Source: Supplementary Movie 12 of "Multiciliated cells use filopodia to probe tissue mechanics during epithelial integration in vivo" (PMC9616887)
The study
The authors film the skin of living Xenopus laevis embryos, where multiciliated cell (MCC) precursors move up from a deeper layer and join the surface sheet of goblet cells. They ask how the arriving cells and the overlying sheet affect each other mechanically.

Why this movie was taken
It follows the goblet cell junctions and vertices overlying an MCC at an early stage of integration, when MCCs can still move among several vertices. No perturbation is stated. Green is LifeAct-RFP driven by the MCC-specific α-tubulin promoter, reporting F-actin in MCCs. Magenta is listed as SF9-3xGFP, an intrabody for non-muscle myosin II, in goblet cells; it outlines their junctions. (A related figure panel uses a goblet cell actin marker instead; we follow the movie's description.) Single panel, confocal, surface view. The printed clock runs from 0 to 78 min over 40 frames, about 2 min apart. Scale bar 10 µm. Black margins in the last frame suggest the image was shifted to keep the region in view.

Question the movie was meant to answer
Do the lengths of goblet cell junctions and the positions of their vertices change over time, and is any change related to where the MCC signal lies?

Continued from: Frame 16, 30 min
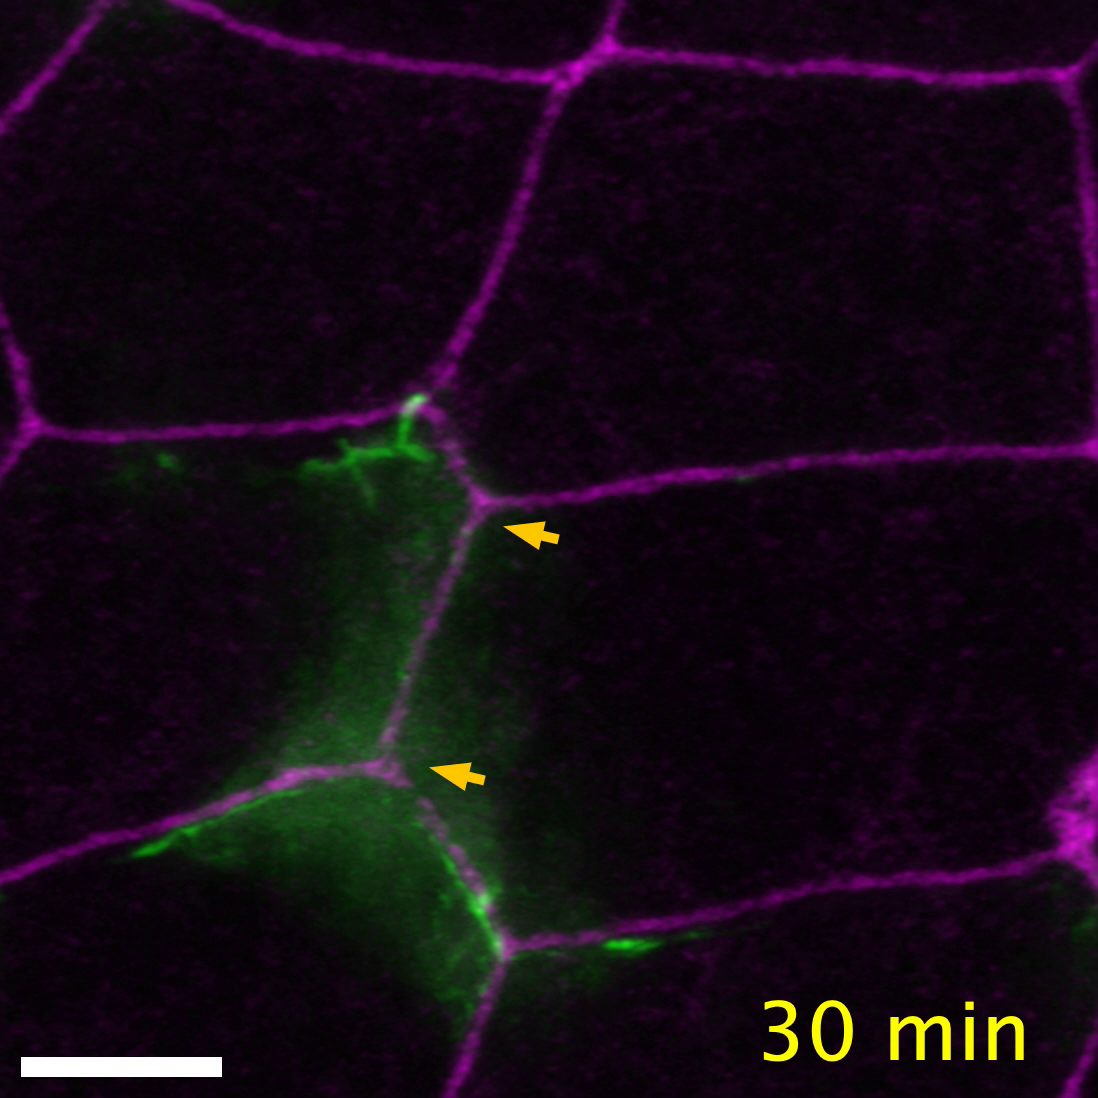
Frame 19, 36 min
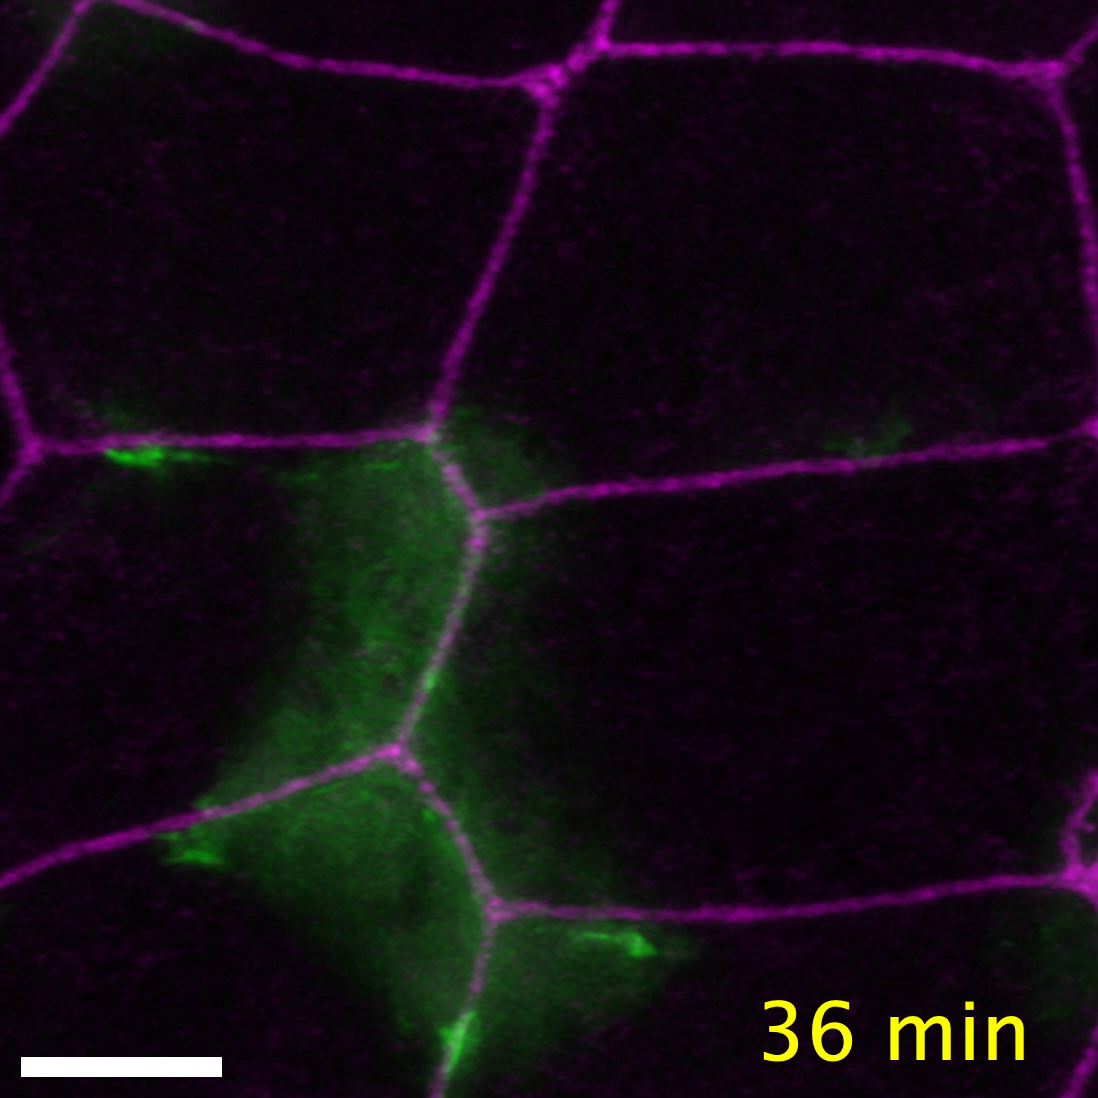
The goblet sheet is now shortening selectively over the MCC, the strongest spatial match so far between its body and junction change. The MCC lies beneath four vertices joined by three junctions, and all three shorten: the long one from about 13.9 to 12.4 µm, mostly after 34 min, the second from about 5.4 to 4.6, and the one at the opposite end from about 10.8 to 9.2. The outermost vertices draw about 3 µm closer, while junctions radiating away from the MCC stay within roughly 0.7 µm of their earlier lengths. This makes sheet-wide deformation a weaker explanation.

The MCC's branched actin dissolves by 32 min, giving way to actin at both vertices of the second junction. Outward bundles peak at 32–34 min, then shrink to short tips as its LifeAct haze extends under five goblet cells. The MCC may anchor these protrusions and pull the vertices inward. Goblet myosin could also drive the shortening, although it shows no clear enrichment along these junctions.

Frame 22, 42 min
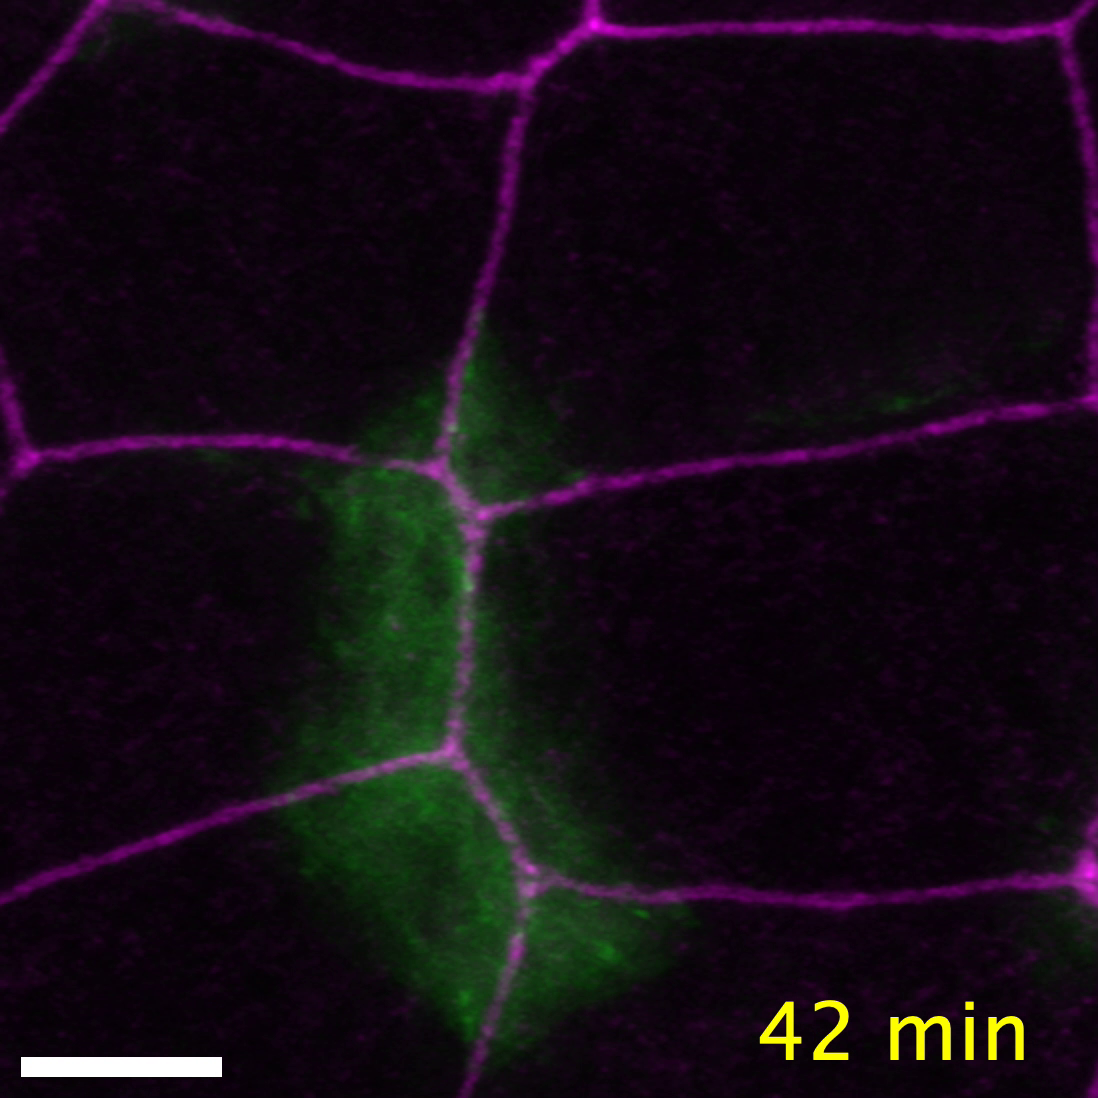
The goblet vertices above the MCC keep drawing together, extending the shortening in my last note. The second junction falls from about 4.6 to 2.8 µm, mostly between 38 and 40 min, well below its earlier dips; this reopens the possibility of a neighbour exchange, though no contact has been lost. The junction at the opposite end shrinks more steadily, from about 9.2 to 7.3 µm, while the long one loses only about 0.5 µm. The outermost vertices come another 3 µm closer, and a radiating junction leaving the cluster lengthens by nearly 2 µm, as expected if its inner vertex is drawn inward.

The MCC meanwhile pulls in its distant protrusions: one thin streak is still long at 38 min, but the bright tips are mostly gone by 42 min, leaving a more compact haze beneath all four vertices. As one flank of the haze recedes, the vertex at that side moves about 2.6 µm the same way. Retraction of an anchored MCC could pull these vertices together, but goblet contraction remains possible without clear myosin enrichment.

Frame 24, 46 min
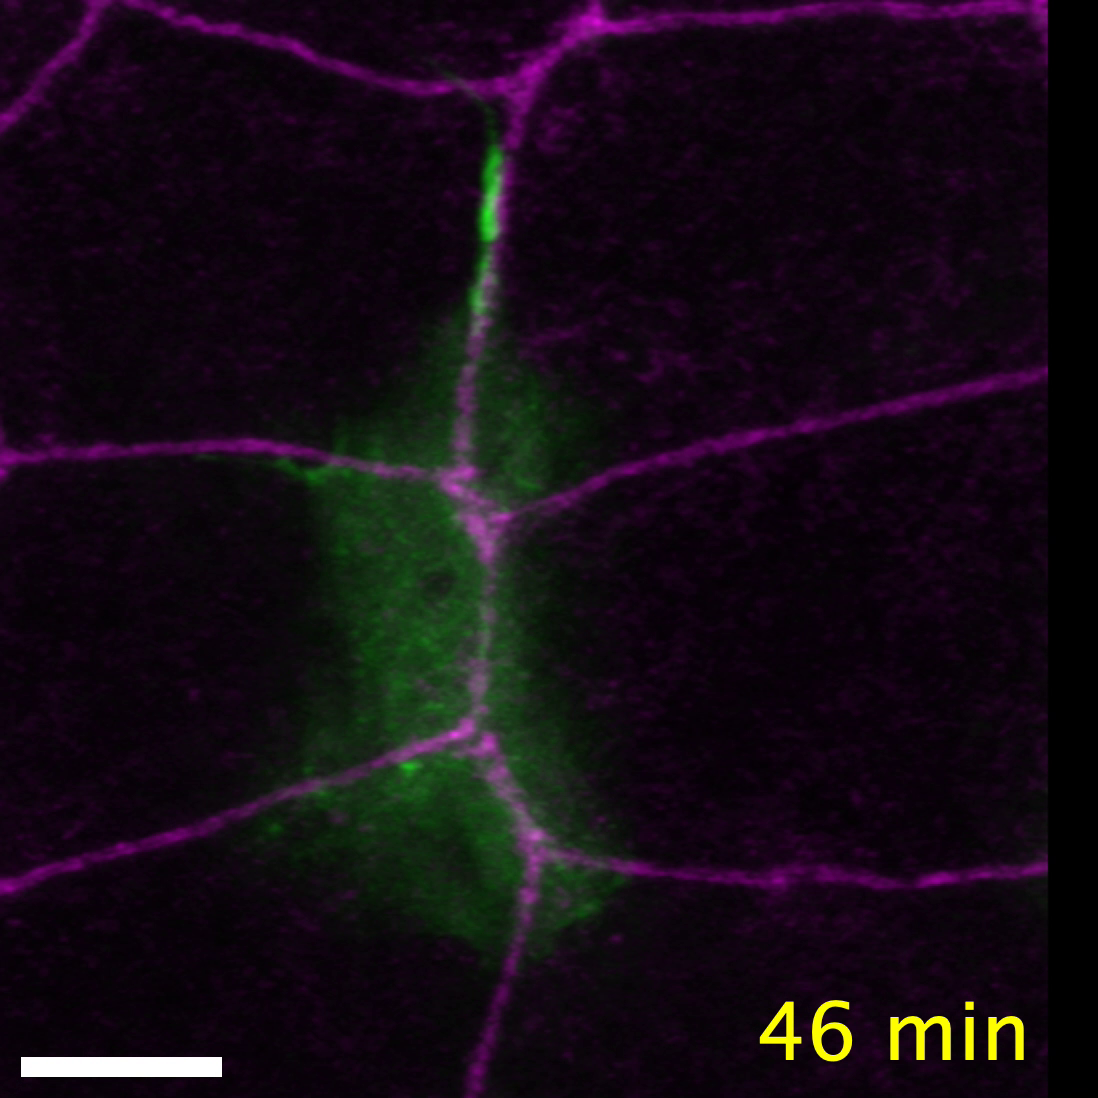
The goblet junctions over the MCC keep shortening, with the long one now leading: it falls from about 12 to 10 µm and the one at the opposite end from about 7 to 6, while the second junction holds near 3 µm. The outermost vertices come another 2.5 µm closer without any contact being lost.

The MCC's opposite flank withdraws by about 4 µm, and the goblet vertex there shifts about 2 µm the same way. Meanwhile the MCC sends a new protrusion away from this retreat: small actin spots at 44 min give way by 46 min to a bright bundle about 8 µm long beside a radiating junction, nearly reaching its far vertex. That junction stays near 20 µm, so this protrusion has not yet displaced it measurably.

Goblet myosin looks broader and more diffuse along the shrinking junctions, especially around the second. This may mean local actomyosin recruitment, but slack or tilted junctions would look similar, so whether they contract actively or are drawn together by the MCC remains open.

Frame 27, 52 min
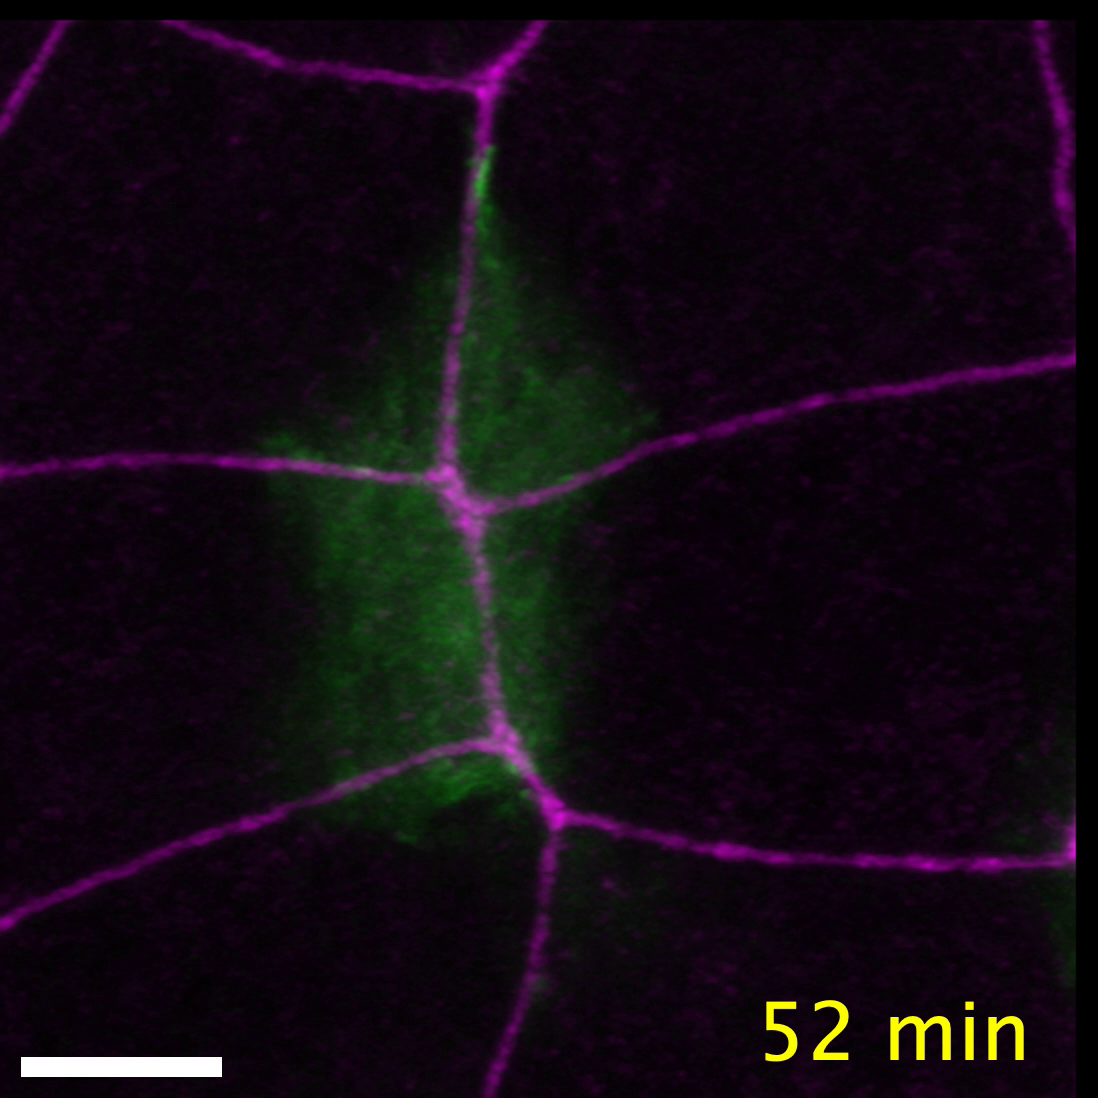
The MCC is shifting its weight from one end of the vertex cluster toward the other, and the goblet junctions respond unequally. Its long bundle beside the radiating junction is mostly gone by 48 min, and its haze then advances along the same path, tapering to a thin actin tip by 52 min. Its opposite flank withdraws about 5 µm, leaving the last vertex at or beyond its edge. Actin streaks clustered at that vertex at 50 min have cleared by 52 min, probably a brief hold before release.

The junction leading to that vertex shortens from about 6 to 4.6 µm, while the long junction reverses, regrowing from about 10 to 11.5 µm, mostly between 48 and 50 min. The second remains near 2–2.5 µm without exchange. The outermost vertices stay about 18 µm apart, so length is mainly redistributed across the shared vertex. MCC retraction could tow the trailing vertex inward, but it cannot simply explain the regrowth.

Goblet myosin now sharpens into bright, compact lines on the two shortest junctions. On the end junction it is about twice as dense per unit length as before the shortening, while radiating and long junctions show no such rise. Halving a junction's length would concentrate its existing myosin about this much, so contraction there is plausible but new recruitment is not required. Myosin along the long junction looks narrower, consistent with renewed stretch.

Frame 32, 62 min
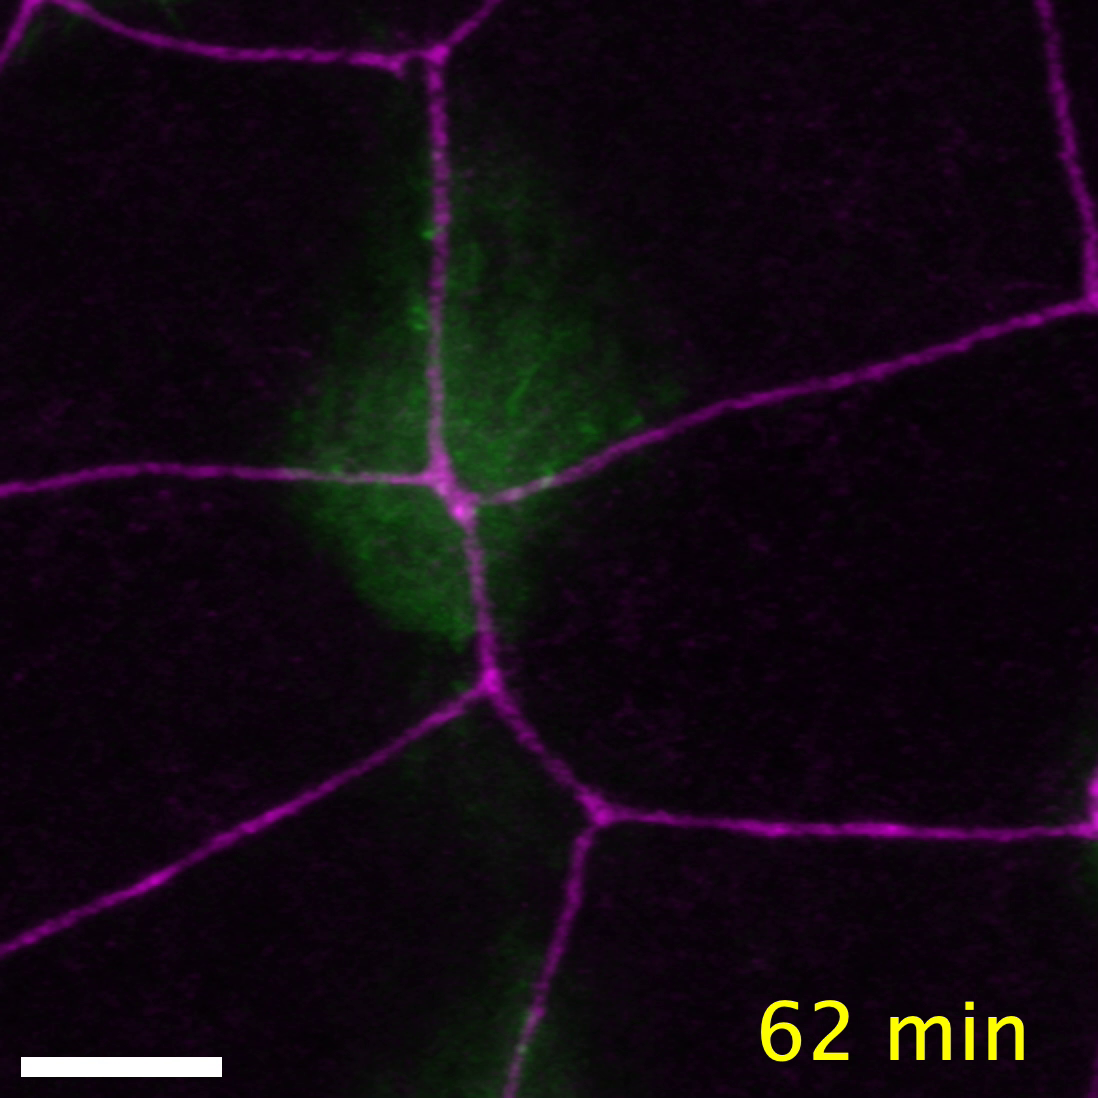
The MCC is letting go of the trailing end of the vertex cluster and concentrating beneath the closely paired vertices, while the goblet junctions it leaves behind redistribute their length. The long junction drops from about 11.5 to 9 µm, nearly all by 54 min, then stays near 8.5 µm. Beyond it, the end junction, now largely free of MCC signal, regrows from about 4.6 to 8.4 µm. Their shared vertex therefore shifts toward the MCC as the outermost vertex moves away.

The MCC's trailing edge retreats to that shared vertex, forms a bright actin focus there at 56 min, and withdraws about 2 µm past it by 62 min. This looks like a temporary hold before release. Anchored retraction could explain the inward shift, and loss of grip the end junction's relaxation, but the focus appears after most of the shortening, and the long junction has not recoiled since.

The paired vertices stay about 2 µm apart without exchange. A separate LifeAct patch, probably another MCC, appears beyond the outermost vertex by 60 min, so it too may influence that side.

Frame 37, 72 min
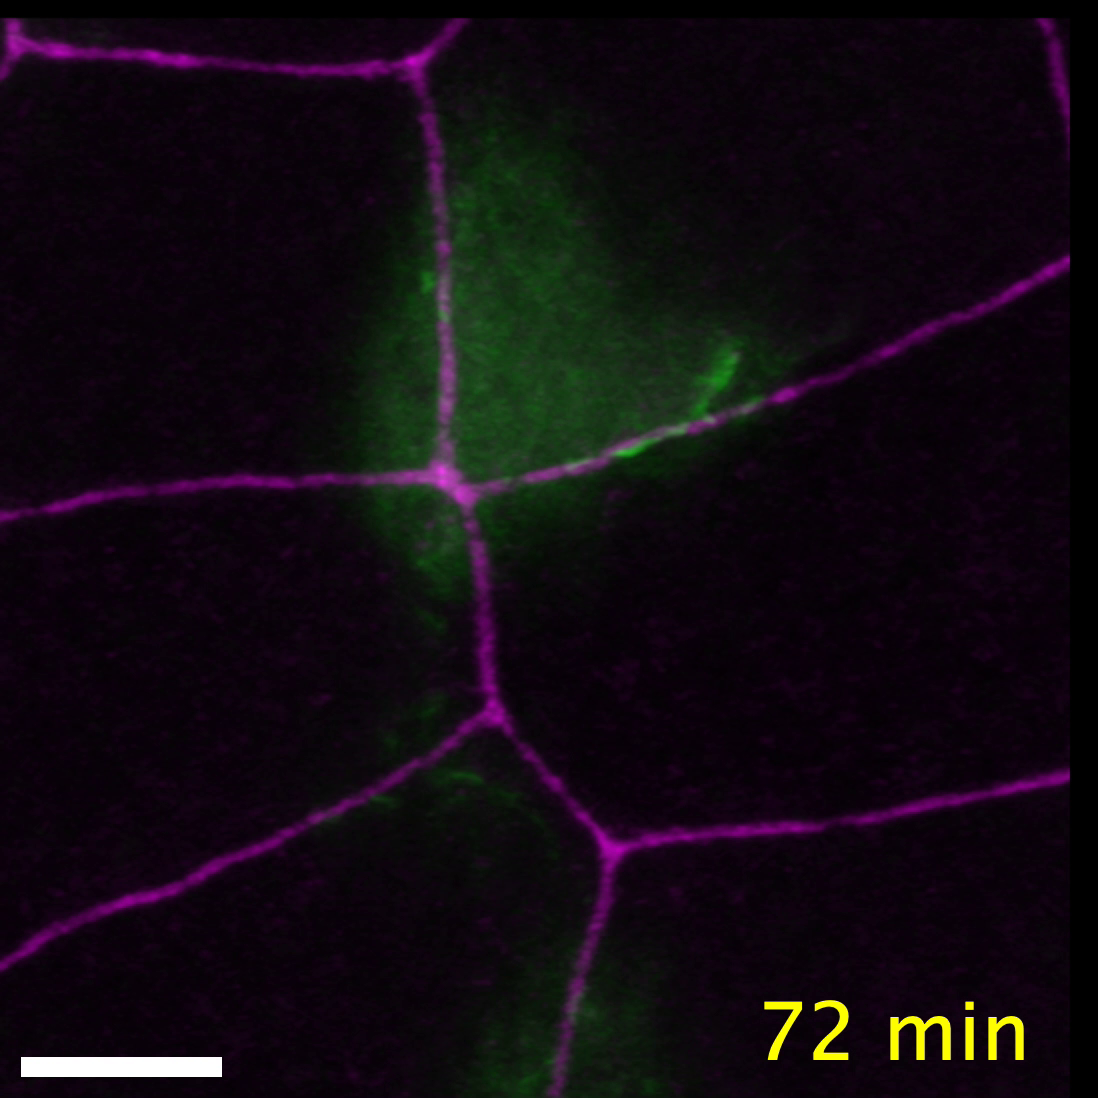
The long goblet junction is now recovering as the MCC loosens its hold, which changes my last note's reading: recoil was delayed, not absent. The main trailing edge of the MCC retreats from about 2 to 6 µm short of the shared vertex by 66 min. Over the same period the long junction lengthens from about 8.9 to 10.4 µm, then reaches about 11 µm. The end junction dips to about 7.5 µm and regrows to 9, so the outermost vertices separate by nearly 2 µm. The paired vertices stay within 2 µm, without exchange.

The MCC meanwhile shifts under the goblet cell on its leading side. Streaks there come and go, then by 72 min form a bright protrusion along the radiating junction.

Lost traction followed by elastic relaxation fits this sequence. However, faint actin arcs gather beside the shared vertex from 66 min, and a broken strand reaches toward it at 70 min. These could be retraction fibres or probes from the second MCC, which might also pull that vertex outward.

